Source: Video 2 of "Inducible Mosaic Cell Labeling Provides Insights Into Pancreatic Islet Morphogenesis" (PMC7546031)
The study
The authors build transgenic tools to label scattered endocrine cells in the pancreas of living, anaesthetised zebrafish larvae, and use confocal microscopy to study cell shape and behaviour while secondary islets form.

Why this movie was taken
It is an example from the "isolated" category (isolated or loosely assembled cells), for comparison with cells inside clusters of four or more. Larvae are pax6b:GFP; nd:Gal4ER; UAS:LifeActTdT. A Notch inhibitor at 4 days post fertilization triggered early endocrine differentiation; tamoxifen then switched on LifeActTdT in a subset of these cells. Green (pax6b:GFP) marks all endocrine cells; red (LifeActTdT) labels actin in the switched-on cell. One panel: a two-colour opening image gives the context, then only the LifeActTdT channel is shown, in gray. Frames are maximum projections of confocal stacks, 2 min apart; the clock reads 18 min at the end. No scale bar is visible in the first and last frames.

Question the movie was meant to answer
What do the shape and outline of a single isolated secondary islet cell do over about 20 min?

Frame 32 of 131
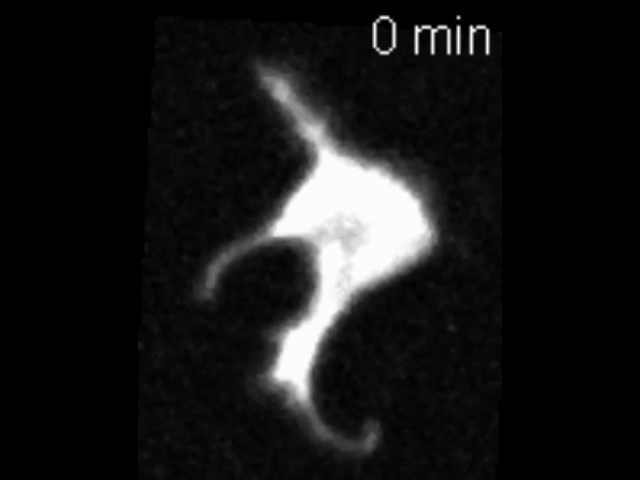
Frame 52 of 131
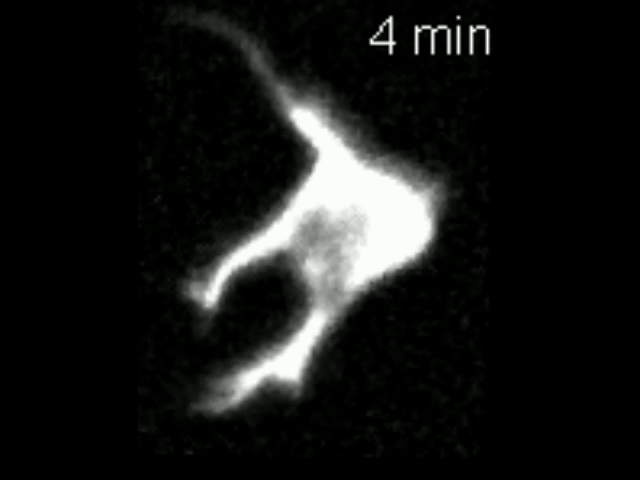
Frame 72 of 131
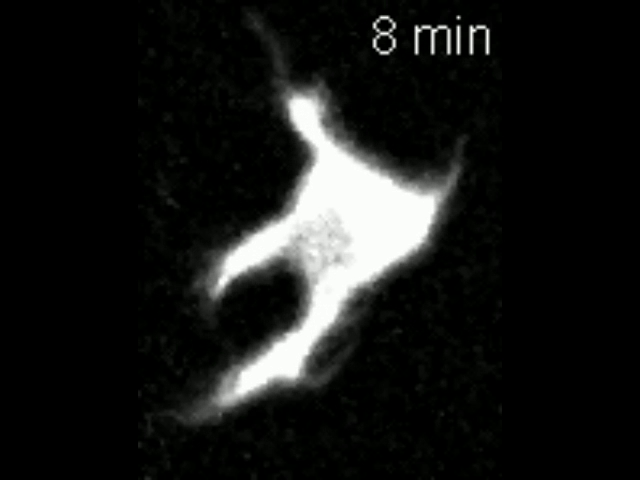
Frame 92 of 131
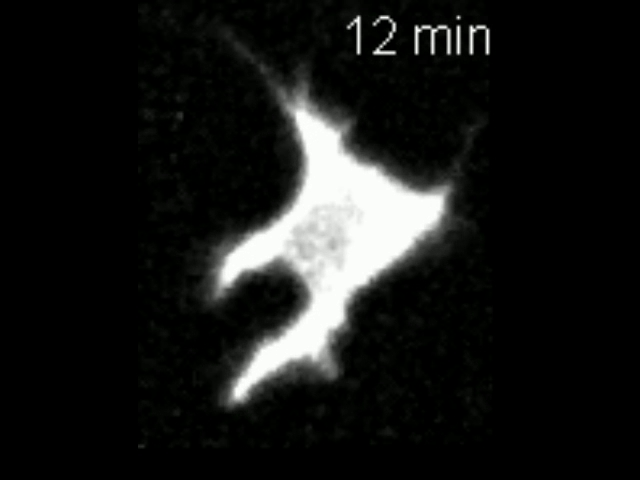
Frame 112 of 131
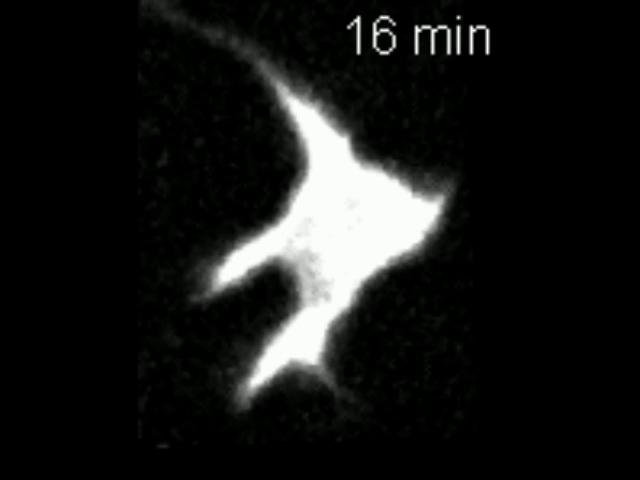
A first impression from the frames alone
The two opposite arms appear to lengthen and shorten in antiphase. Seen: at 0 min the neighbour-side arm is short while the forked arm carries its long hook. At 2-4 min the neighbour-side arm has a long strand and the fork is compact. At 6-10 min the neighbour-side arm is reduced to a stub, apart from one thread at 8 min, while the forked arm reaches its greatest length. From 12 to 18 min the neighbour-side strand returns and the main fork branch draws back. That is about two alternations, which the notes list arm by arm without linking. Inference: opposite protrusions may compete for a limited pool of actin, membrane or Rac/PI3K activity, or be coupled through membrane tension. That would be a slow polarity oscillation in a cell that otherwise seems to have no front. Strong rival: if the cell lies tilted in depth, drift of the confocal stack would hide one end while revealing the other. The two-colour opening image, with both ends fairly long, does not fit simple antiphase.

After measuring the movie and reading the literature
Two opposite arms: see-saw not established
In one lone zebrafish islet cell two opposite arms change length strongly, but over ten snapshots a simultaneous see-saw is not separable from chance, a possible two-minute-delayed one was found only after searching, and neither shows up consistently in three other cells.

The deciding tests, raw depth stacks, faster imaging and more cells, cannot be run here. What remains is one islet cell at ten time points, so I can say that a see-saw is not established, not that it is absent.

The changes themselves are real. The neighbour-side strand is long at 2-4 min, shorter at 6, a thread at 8, gone at 10 and long again by 14-18 min; the fork's main branch peaks at 8-10 min. The source paper's Fig 8B shows the same cell and events.

The link between arms is weak at the same moment. Correlation is negative at all five thresholds but significant at 0 of 5 (r -0.22 to -0.57), and step-by-step changes are opposite about as often as not (4 of 9 at the most sensitive threshold). The main branch was growing, not compact, at 2-4 min, and two alternations appear only if one switches between fork branches. Among ten pairs of independent simulated arms, one this negative turns up in 37-49% of runs. But power is low: a true correlation of -0.5 would be found in only a third of runs.

One measurement went against my reading. The fork's main branch correlates at -0.88 with the opposite arm two minutes later, and no single point drives this. I found it after searching lags; it falls to -0.53, -0.39 and -0.08 at higher thresholds, which mostly see the stem. Independent arms reach it in 1-3% of simulations for one pair over five lags, and 9-22% over ten pairs. It is a lead, not a result.

It does not recur consistently: 0 of 3 other movies. S3, the other isolated cell, shows no significant same-time relation; S4 is positive at two thresholds but negative at the highest, with falling brightness; S5 is mostly positive or near zero, apart from failed traces.

I favour chance alignment of loosely coupled protrusions (about 60%), with real competition at about 20% and depth or display effects for the rest. The cell has depth, slices could be removed, and the strand is cropped. Speeds near 3 µm/min make 2-min sampling coarse (inference).

Nothing here tests actin supply, membrane, tension, Rac or PI3K. The paper describes extension and retraction and calls protrusive behaviours stochastic; in the text, figures and supplements I examined it does not relate one arm to another. See-saw competition is known in branched cells on networks and described in neurites, so only the setting would be new.

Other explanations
1. Real competition, simultaneous or with the fork leading by about 2 min: about 20%. For: negative trend at low thresholds; delayed r -0.88; known see-saw in branched cells. Against: post hoc, weakens at higher thresholds, 1 of 4 cells, and one slow cycle at most. Actin pool, membrane, Rac, PI3K and tension are all unmeasured.

2. Depth or projection (tilt, z drift, removed slices): about 13% as main cause. For: the cell has real depth (Fig 7A rotated view); blurred slices were sometimes removed and shifts corrected; frame borders are rotated and shifted. Against: the stem and body outline remain visible while the strand goes. The deciding test, raw z-stacks, cannot be run here.

3. Cropping, saturation and display scaling: about 7% as main cause. For: many saturated pixels, higher background in the first two images, strand cut by the crop. Against: they do not explain the strand's absence at 10 min.

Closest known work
Nearest opened: PMC12757058 (passages). Branched endothelial cells and macrophages on networks show see-saw, out-of-phase activity and length of competing arms. Same: the claimed behaviour. Different: in vitro, migrating cells, model plus measured actin activity. Left as new, if real: the same in one islet cell in a living larva.

PMC5818004 (opened, passages): zebrafish endocrine cells extend and retract processes toward and away from neighbours; PI3K is needed for fine protrusions. No coupling between opposite arms in the passages read.

PMC3240471 (opened): neurites, where rapid growth of one branch is often accompanied by retraction of others, modelled as tubulin competition.

PMC4900667 and PMC13279283 (abstracts only): long-range membrane tension and Rac-Rho coupling; mechanisms only.

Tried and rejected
Tried for same-time antiphase: five thresholds, longest fork tip or main branch, without 0 min, with the opening image (r -0.38), step changes, circular shifts (fraction as negative 0.10-0.45): none significant. Length budget: SD of the two-arm total is 38 px, against 46 and 28 px for single arms, so no tight conservation. Lags -3 to +3: +1 gives the negative result reported above; -3 gives +0.73 on 7 pairs, not interpreted.

Corrected from my first report: "positive in all other movies" was too strong, since S4 reverses at threshold 70 and S3 is non-significant; and "injected antiphase always detected" held only for perfect coupling. A check traced S3-S5 with one threshold and could let S3's upper tip merge with the clock; a check repeats this at three thresholds with that area masked.

Not possible here: z-stacks, faster sampling, laser cutting or Rac photoinhibition.

